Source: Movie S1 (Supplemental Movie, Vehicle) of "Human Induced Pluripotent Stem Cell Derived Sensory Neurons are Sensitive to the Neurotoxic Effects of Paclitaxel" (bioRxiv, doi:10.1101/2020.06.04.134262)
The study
The authors differentiate human induced pluripotent stem cells (line WTC11) into sensory neurons and use the cultures to study how chemotherapy drugs, mainly paclitaxel, affect neurites, mitochondria and excitability.

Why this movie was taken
It is the vehicle control (0.2% DMSO, 72 h, no drug) of a set of three; the other two show 0.1 and 1 µM paclitaxel. Living mature neurons were co-stained with MitoTracker Green FM, which marks mitochondria and was used to follow them along neurites, and TMRM, which reports mitochondrial membrane potential. The movie is a single greyscale panel; the channel is not labelled, but is probably MitoTracker Green FM. Spinning disk confocal, 100X water objective, 37°C. The methods give one image every 3 s for 6 min (100 ms exposure), which fits the 120 frames; no clock or scale bar is printed.

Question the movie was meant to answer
Do mitochondria move along the neurites of neurons not exposed to drug, and if so in which directions and how much, for comparison with the drug-treated cultures?

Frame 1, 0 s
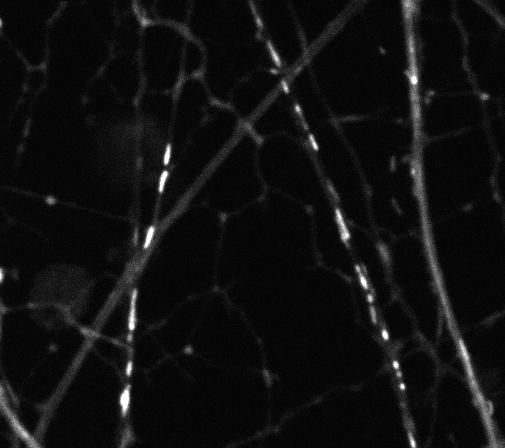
These are human sensory neurons made from iPSCs, and their long neurites depend on mitochondria delivered far from the cell body. In neurons generally, kinesin-1 carries mitochondria outward along microtubules and dynein carries them back, with Miro/TRAK adaptors linking cargo to motor, while anchoring proteins such as syntaphilin hold many in place to supply ATP and buffer calcium locally. Paclitaxel binds microtubules, the tracks themselves, so this vehicle culture sets the baseline: how many mitochondria move, and which way, when the tracks are undisturbed.

At the start, two neurites hold well-separated mitochondria, short rods and dots strung in single file along the neurite axis, as expected for organelles aligned with microtubules in a narrow process. The panel does not say which dye it shows. MitoTracker Green would mainly mark where mitochondria are, whereas TMRM would light only the polarised ones, so a gap in a row may be empty or may hold a mitochondrion without dye. Thicker processes, perhaps bundled neurites, show mostly diffuse signal with few resolvable mitochondria, and a fine branching mesh between them carries only faint swellings. The neurites look continuous, without obvious fragmentation. One frame cannot separate moving from anchored mitochondria, and with no identifiable parent cell body, outward and inward directions cannot yet be assigned.

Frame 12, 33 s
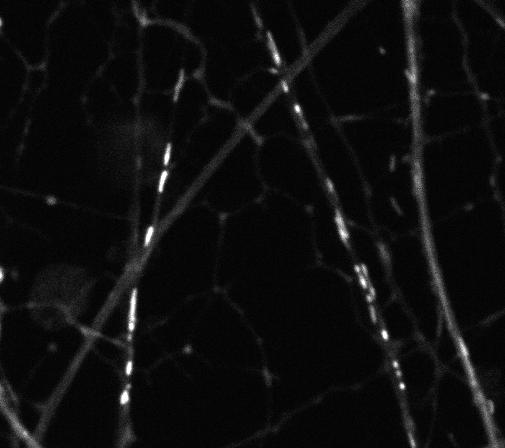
The mitochondria of the two clearest neurites keep their places over these 33 s, but several gain or lose signal where they sit, as if their membrane potential were flickering. In the left neurite, a faint swelling at the bend beside a side process sharpens into a rod at 15 s and keeps brightening, while the diffuse signal in the adjoining shaft falls by about a third. That fits a resident mitochondrion drawing dye out of the cytoplasm as it repolarises, better than an arrival, because the faint precursor already spans the same stretch. Part of the terminal cluster fades over the first 15 s beside a steady neighbour.

In the central neurite, a rod beyond the bundle crossing is steady through 27 s and nearly gone by 33 s, with no matching rod appearing farther along. A dimmer one nearer the crossing fades at 18 s and is back in place by 24 s. Loss of focus would dim neighbours together, which does not happen. Individual mitochondria in cultured hippocampal neurons loaded with TMRM fluctuate in this way (PMC3587568), so this panel may be reporting potential as well as position. Lower in the central neurite, mitochondria lie side by side from the start, so the process is wide enough for more than one row.

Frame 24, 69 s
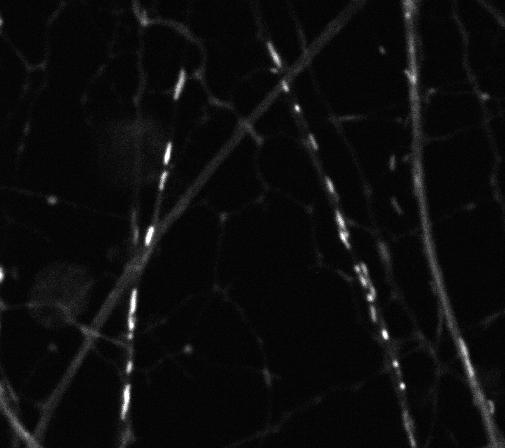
The thick process to the right gives the first run that can be followed: a faint dot moves steadily from about 30 s to 69 s, covering roughly three rod lengths, and heads away from the bright rod resident in that process. Its position advances over successive frames, so this is motor-driven transport, though the cargo is dim and could be a small or weakly polarised mitochondrion or another dye-bearing organelle. Beside the resident rod, a second rod lights up from 42 to 54 s and again at 66 s in the same place, without moving.

In the left and central neurites, by contrast, the changes stay in place. The lower of the left neurite's two middle rods dims in steps from 60 s, partly recovers at 69 s and never shifts. In the terminal cluster, the part that faded in the opening seconds relights over 60 to 66 s. In the central neurite, the rod lost by 33 s reappears by 69 s with the same edges, just as a dim one nearer the crossing fades. That could be mistaken for a short run away from the crossing, but the bright one occupies its old site exactly, so depolarisation of one mitochondrion and repolarisation of its neighbour fit better.

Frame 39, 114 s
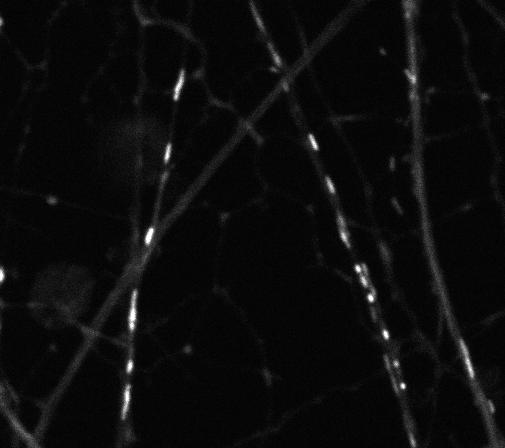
Transport continues in the thick process to the right, where the first moving dot is followed until about 87 s and a second sets off along the same route by 84 s. The second also heads away from the resident rod, runs for about 25 s, then slows sharply from about 108 s, as cargo does when its motors pause. Two successive dots in one direction suggest a shared polarity of tracks or motors, though outward or inward is unknown.

The left and central neurites still show exchange of signal rather than of position. In the left neurite, the lower middle rod has lost its signal by 75 s, and part of the terminal cluster goes dark by 84 s and relights from 111 s in the same place. In the central neurite, the rod just past the crossing drops abruptly at 75 s, and the rod that relit by 69 s goes on brightening to 114 s, as expected if repolarisation loads dye gradually. On the far side of the crossing, a mitochondrion dark since about 48 s returns at 105 s where it was before. Lower down, a dim rod disappears at 102 s and is returning by 111 s, while an elongated mitochondrion becomes visible beside two dots from about 102 s. It brightens without any approach, so it was probably already there with little dye.

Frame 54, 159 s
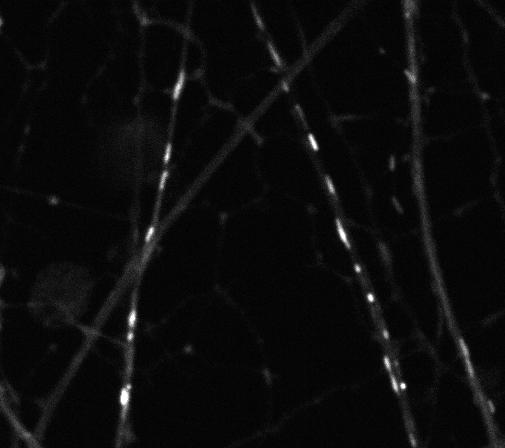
Two dots now travel the thick process to the right at once. The one that had slowed speeds up again after about 126 s, and a third, the clearest, starts near the resident rod at 129 s and follows in the same direction through 159 s. Both keep to single, continuous paths with changes of pace, the stop-and-go behaviour expected of motor cargo, and cover about one rod length every 10 to 20 s.

The left and central neurites keep cycling signal among stationary mitochondria. In the left neurite, a dot between the crossing and the terminal cluster loses its signal within 3 s, between 120 and 123 s. A rod just below the crossing goes dark at 147 s, and the lower middle rod partly relights by 159 s at its old position. At 144 s the shaft near the bend brightens for one frame, consistent with a pulse of released dye.

In the central neurite, one rod of the side-by-side group vanishes between 138 and 141 s while the dots on either side remain. Such sudden losses suit collapse of membrane potential, which empties a mitochondrion of dye faster than it refills. Lower down, the elongated mitochondrion beside the two dots brightens to about 145 s and stays put, so it has not passed them. Past the crossing, a small one is lit again from 120 to about 144 s.

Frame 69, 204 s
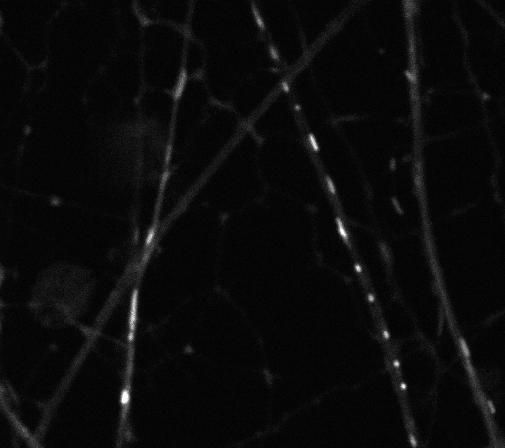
The left neurite now shows most plainly that its mitochondria release and regain dye without moving. The rod at the bend collapses at 168 s, and in that frame the diffuse signal along the shaft on both sides of it rises by about half. When the rod relights at 183 s, in the same place, the shaft dims again. Dye that a depolarised mitochondrion sheds into the cytoplasm, and reclaims on repolarising, explains this reciprocal change; transport or focus would not. The upper middle rod fades from 177 s, a rod below the bundle crossing refills from 177 s to the same length it had in the first minute, and part of the terminal cluster goes dark at 192 s.

In the central neurite, the elongated mitochondrion beside the two dots dims along its whole length from 171 s and is lost by 180 s, while the dots stay lit. On the far side of the crossing, one rod is lost by 195 s and returns by 204 s as its neighbour brightens, each at its own site.

In TMRM-loaded myotubes, illumination itself drives such cycles of depolarisation and recovery by opening the permeability transition pore (PMC4244163); nothing here reports the pore. In the thick process, the second moving dot is followed to about 180 s and the third, after slowing, to about 189 s, so transport and flickering go on side by side.

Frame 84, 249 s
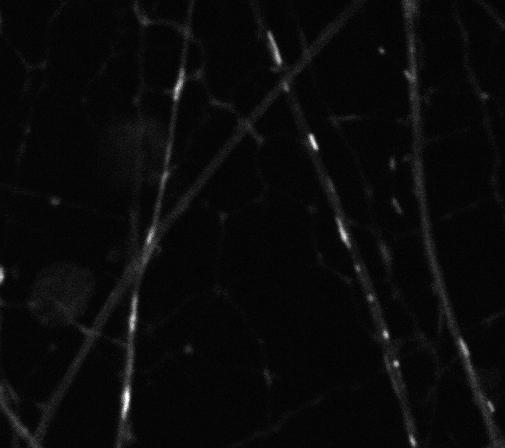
The left neurite's mitochondria go on trading signal in place. The rod below the bundle crossing goes dark between 222 and 228 s just as part of the terminal cluster relights, but both keep the edges they had in earlier bright spells and nothing appears between them. Two unconnected potential changes, or dye freed by one and taken up by the other, account for this without a run. A small rod between them loses its signal at 216 s.

The central neurite blinks faster. The bright rod past the crossing loses about half its signal at 228 s and has most of it back 3 s later, and the shaft around it flashes in the same frame, so a transient depolarisation can be shorter than a few seconds. Beyond the crossing, a rod goes dark at 225 s, and the stretch between it and the crossing lights up from about 237 s at a site also lit in the first minute. The dot in the gap past the crossing is lost by about 219 s. Farther along, the lower parked dot fades gradually to 249 s, which bleaching or slow loss of potential could explain.

In the thick process to the right, the second rod beside the resident one relights at about 219 s and is dark again by about 246 s, once more without moving. A fainter dot may be running the usual way here, but it is barely above noise.

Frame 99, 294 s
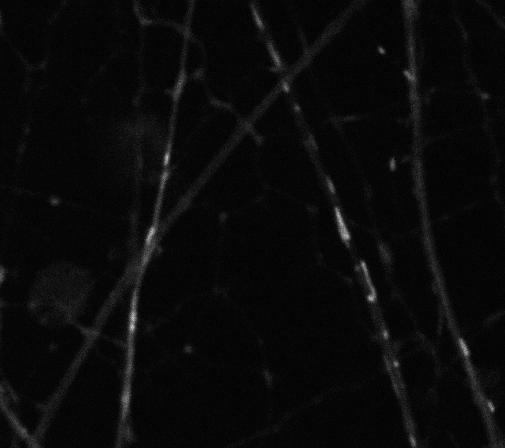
More mitochondria in both neurites lose dye, and some regain it. In the central neurite, the brightest rod past the crossing collapses at 261 s as the shaft beside it flashes for one frame, then relights dimly at the same place from 273 to 282 s and goes dark again. Neighbours hold, so one mitochondrion is depolarising and partly recovering. Farther along, a long curved mitochondrion lights up from 258 s beside a resident dot, in the outline seen there during the first two minutes. The elongated one beside the two dots is back too, from about 252 to 291 s. Both reappear in place, so neither has docked from elsewhere.

In the left neurite, the terminal cluster, the steadiest bright group so far, loses its signal from 261 s and is mostly gone by 270 s. The rod at the bend follows at 273 s, again with a rise in the shaft, and a middle rod dim since about 190 s faintly relights from 276 s. The rod below the crossing blinks on at 264 and again at 279 s.

The diffuse shaft signal stays raised as the rods dim, which suggests recovery from depolarisation is becoming less complete. With fewer mitochondria holding dye, an organelle's absence from the image no longer means absence from the neurite.

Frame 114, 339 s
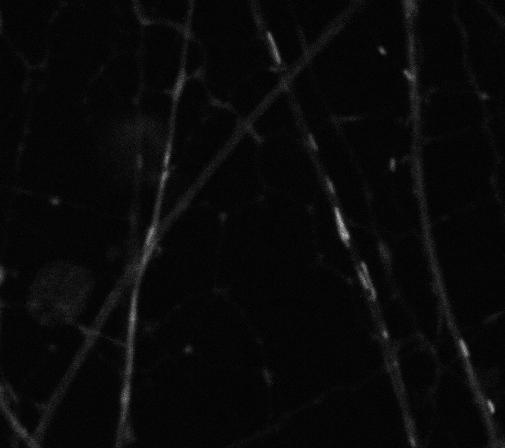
The left neurite's rod at the bend relights in place from 312 to 327 s and goes dark by 330 s, and the shaft beside it dims while the rod is lit and fills again when the rod fails. This is the same resident mitochondrion cycling, weaker than before, and not a traveller from the middle stretch, where the upper rod dims separately by 306 s. The signal peak at the bend is now about half its earlier maximum, from bleaching, lower potential or both.

In the central neurite, the rod past the crossing is lit briefly at about 297 to 300 s and again from 324 s, at exactly the site it has used since the start. The apparent pause point is therefore a fixed mitochondrion. On the far side of the crossing, another site relights from about 333 s. Farther along, a second rod of the side-by-side group regains dye by about 309 s, so the group looks double again, much as it did at the beginning, while the dot beside it is lost at 318 s and the last of the two parked dots by 330 s.

The neurites stay continuous as their mitochondria fade, so this is a change in the organelles or their dye and not visible degeneration. No run can be followed in any process here, although dim cargo would now be hard to detect.

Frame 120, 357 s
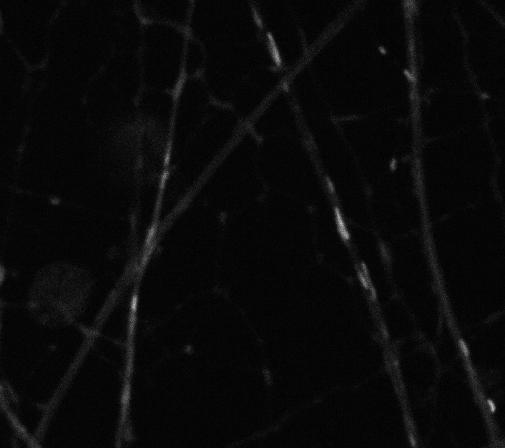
The mitochondria are still flickering in place as the recording ends. In the central neurite, the rod past the crossing goes dark at 354 s, while the bright group farther along stays lit. The dot at the crossing brightens slightly at 357 s, but it has occupied that site since the start, so it is not the same organelle running back. On the far side of the crossing, a mitochondrion near the field edge regains dye from 351 s behind the long rod. In the left neurite, the rod just below the bundle crossing, dark from 339 to 345 s, is lit again from 348 s.

Over six minutes, the resolved mitochondria of these two untreated neurites have stayed parked while losing and regaining dye, some of them repeatedly. By now both neurites have lost about half their signal, through bleaching, depolarisation or both. Followable transport was confined to a few dim dots in the thick process to the right, all going one way. Without a cell body, that direction cannot be called outward or inward.

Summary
These iPSC-derived sensory neurons hold the resolved mitochondria of their two clearest neurites in place for six minutes, while individual ones lose and regain dye. Each relights at its old site with nearly the same edges: the rod at the left neurite's bend at 15, 183 and 312 s, and the rod past the central crossing at 69, 273 and 324 s. Losses are often abrupt and recovery gradual. When the bend rod fails at 168 s, the shaft beside it fills with diffuse signal, which clears as the rod relights at 183 s. Transient depolarisation, with dye passing to the cytoplasm and back, explains this better than transport or focus.

True runs are faint. In the thick process to the right, three dim dots can be followed, from about 30 to 87 s, 84 to 180 s and 129 to 189 s. All move away from the resident rod, with changes of pace.

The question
Partly answered. Movement without drug is seen: three followable runs in one process, all in one direction, at roughly one rod length every 10–20 s while moving. Outward or inward cannot be assigned without a cell body, no scale is given, and the dots may not all be mitochondria. No run was found in the two clearest neurites, although dim cargo could hide among the flickers. Appearances and disappearances there should not be counted as movement. Bidirectional traffic is not shown. Comparison with paclitaxel is unsafe from these movies: field signal falls by about 40% here but by less than 10% in both drug movies, where abrupt blinking is almost absent. Dye, light dose or focus may differ as well as drug.

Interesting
1. Mitochondria flicker independently in an untreated culture. In hippocampal neurons with TMRM, similar fluctuations are abolished by FCCP (PMC3587568); in myotubes, TMRM illumination provokes them and cyclosporin A nearly stops them (PMC4244163), but in isolated mitochondria their frequency did not depend on light (PMC8278022). Confident of the flicker, not of its cause. Vary the light dose, and add cyclosporin A and FCCP.

2. The panel behaves like a potential dye. It may be TMRM, or MitoTracker Green that is not firmly retained. Either would confound a motility count based on brightness. Moderately sure. Repeat with matrix-targeted fluorescent protein alongside TMRM.

3. The moving dots are dim and share one direction, while bright mitochondria stay parked. The mobile pool may be smaller or less polarised, or another organelle; three runs cannot decide. Label mitochondria and late endosomes separately, in microfluidic chambers that fix polarity, and score continuous kymograph tracks only.

